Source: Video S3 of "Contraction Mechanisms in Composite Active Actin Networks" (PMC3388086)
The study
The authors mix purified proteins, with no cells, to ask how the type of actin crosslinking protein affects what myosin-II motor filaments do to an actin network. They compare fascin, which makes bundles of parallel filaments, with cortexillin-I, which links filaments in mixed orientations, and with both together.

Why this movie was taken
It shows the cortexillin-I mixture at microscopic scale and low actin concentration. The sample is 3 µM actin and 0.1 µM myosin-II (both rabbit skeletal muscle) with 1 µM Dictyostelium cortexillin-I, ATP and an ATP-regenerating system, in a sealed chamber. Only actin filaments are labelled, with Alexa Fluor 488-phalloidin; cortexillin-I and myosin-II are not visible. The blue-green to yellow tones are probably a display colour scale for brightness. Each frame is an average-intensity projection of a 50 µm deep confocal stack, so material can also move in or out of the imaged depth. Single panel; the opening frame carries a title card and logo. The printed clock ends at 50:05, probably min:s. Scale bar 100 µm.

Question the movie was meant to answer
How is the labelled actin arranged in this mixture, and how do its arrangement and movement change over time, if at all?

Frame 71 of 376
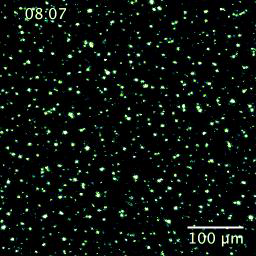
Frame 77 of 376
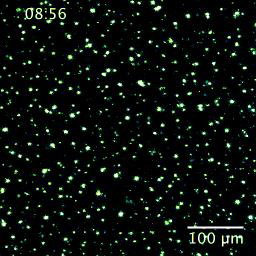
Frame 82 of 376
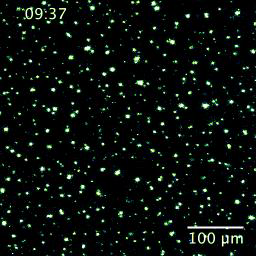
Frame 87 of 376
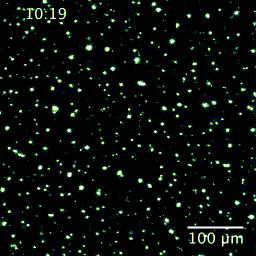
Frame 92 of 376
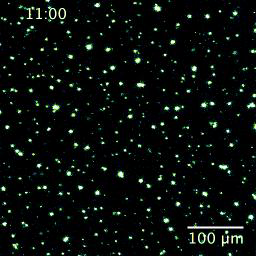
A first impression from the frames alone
Separated actin clusters snap together across up to about 40 µm with no visible bridge, and late closures are at least as fast as early ones. Seen: pairs 12-20 µm apart closed at about 1-2 µm/s between 8 and 14 min. A 39 µm gap closed at up to about 2.6 µm/s after 30:57. Gaps of 37 and 29 µm closed at nearly 3 µm/s after 44 min. Both partners moved, usually the smaller one farther, while surrounding clusters barely moved. Established: a single actin filament is usually much shorter than 40 µm in such mixtures, so a tether that long would normally need several filaments in series. Inference: the fastest closures span long gaps, as expected if many contractile units in series add their speeds (telescopic contraction). The counter-case is a 39 µm pair at 19:07 that closed at only about 0.8 µm/s. Viscous drag on micrometre-sized clusters at these speeds is well below a piconewton in water, so very few motors would be enough. Motors therefore need not be plentiful late, only linked.

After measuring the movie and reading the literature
A few distant actin clumps snap together late
In one movie of purified actin, myosin and a crosslinker, 35 isolated pairs of actin clumps were seen to merge, and three of the six late pairs, 27 to 42 micrometres apart, rushed together at 2.6 to 2.9 micrometres per second with no link visible between them.

The needed tests of cause cannot be run here: no myosin-free or blebbistatin movie, no tracer beads, no labelled myosin, and the two other microscopic movies lack isolated clusters. What follows is from one movie.

Actin, cortexillin and myosin at low density condense into compact clusters that merge over 50 minutes. The reader's three late cases are all real. At 30:57 a pair 37 µm apart, still beforehand, merged in three intervals; at 44:43 a 42 µm pair closed in two; at 46:38 a dim 27 µm pair closed in about one. Peak speeds were 2.6-2.9 µm/s.

I accepted 35 isolated mergers by eye. Five of six late ones beat the early median of 1.13 µm/s, and three beat all 29 earlier ones; one late merger reached only 0.65. Late versus earlier is p=0.07, and late gaps are longer. So these six show no slowing; 'faster with age' is not established. Mergers also became rarer. Fade-corrected automatic candidates fell from 20 to 4, 5, 0 and 1 per block, and ordinary displacements halved, as the paper's mean square displacement leads one to expect. Thinning of clusters could explain part of the rarity.

Neighbours did not move with the pairs, which speaks against local flow. The three late pairs show no bridge above control pairs, but 5 of 15 measured events do exceed the controls' 95th percentile, so invisibility is not general; and a few filaments would be hidden anyway. The dimmer partner moved farther in 16 of 22 (p=0.09 for the size relation).

The mechanism is inferred. The authors' electron micrographs show arms of several filaments, with myosin, and name them as the basis of fusion. One pair that half closed, paused for three minutes and then merged fits their stop-and-go description. Nobody has shown an arm of 40 µm.

Telescopic contraction is undecided. Speed correlates with gap (rho 0.41), but sampling every 8.25 s produces that from gap-independent speeds; the fraction closed per step leans the other way, toward telescopic; the slow 38 µm pair leans against it. Speeds below single-filament gliding on skeletal myosin (established knowledge) do not require motors in series.

The source paper already reports fusion, arms and late stop-and-go, without gaps, speeds or rates in the text or in Figs 2, 5, 6, S2-S4 and S6. Fascin runs from the same laboratory reach 0.6 µm/s. What is left as new is a set of numbers for a known mechanism.

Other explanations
1. Telescopic contraction (speed proportional to gap), about 30%. For: peak speed versus gap rho 0.41, p=0.014, n=35; fraction closed nearly independent of gap (rho -0.17); simulations at 0.05-0.07 per s fit both. Against: gap-independent speeds of 1.8-2.2 µm/s sampled every 8.25 s predict rho 0.37-0.46 on their own; 13 uncensored events give rho 0.43, p=0.15; the 38 µm pair closed at 0.92 µm/s.
2. Gap-independent speed, about 50%. For: reproduces the speed-gap correlation. Against: it predicts a fraction-closed correlation of -0.42 to -0.50, stronger than the -0.17 seen; at 1.2-1.5 µm/s -0.17 falls outside the 95% range, and at 1.8-2.2 just inside. Undecided between 1 and 2; the rest is mixed behaviour.
3. Recoil of a pre-stressed arm after crosslinks release, about 15%: abrupt onset fits; not excluded, and could coexist with 1 or 2.
4. Local flow or drift, <5%: neighbours do not follow; no tracer beads.
5. Diffusion, <2%: median one-frame step 0.36 µm late, against jumps of about 20 µm.
6. Projection: depth is lost, so gaps are minimum values, and each cluster is sampled at its own time in the stack, so one-step speeds are uncertain.

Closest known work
Nearest: PMC3388086 (opened, the source): same fusion events and arm mechanism; left as new are only the numbers (gaps, closing speeds, merger frequency, 35 events in one movie). PMC3162599 (passages read): same laboratory, actin/fascin/myosin run-and-stall motion, maximal run velocity 0.6 µm/s; other crosslinker, no pair closures. PMC5007339 (passages read): telescopic speed in a continuous two-dimensional sheet. PMC9618044 (passages read): myosin aggregates merge hierarchically in yeast ring ghosts up to a spacing set, in simulation, by filament length; no snap across a gap in solution. PMC3369942 (abstract only): model of actin cluster coalescence in a bundle.

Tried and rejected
Wide-radius linking made false jumps of 2-3 µm/s between faint spots; not used. A search from frame 66 gave hundreds of ambiguous pairs, so only kymographs accepted by eye were kept; this is a selection. A first bridge measure suggested +8.9 units late; with control pairs the median was 2.6 against 1.8. A check and a check returned nothing and were rerun. A permissive merger count kept partial and crossing events, so it is reported as candidates only.

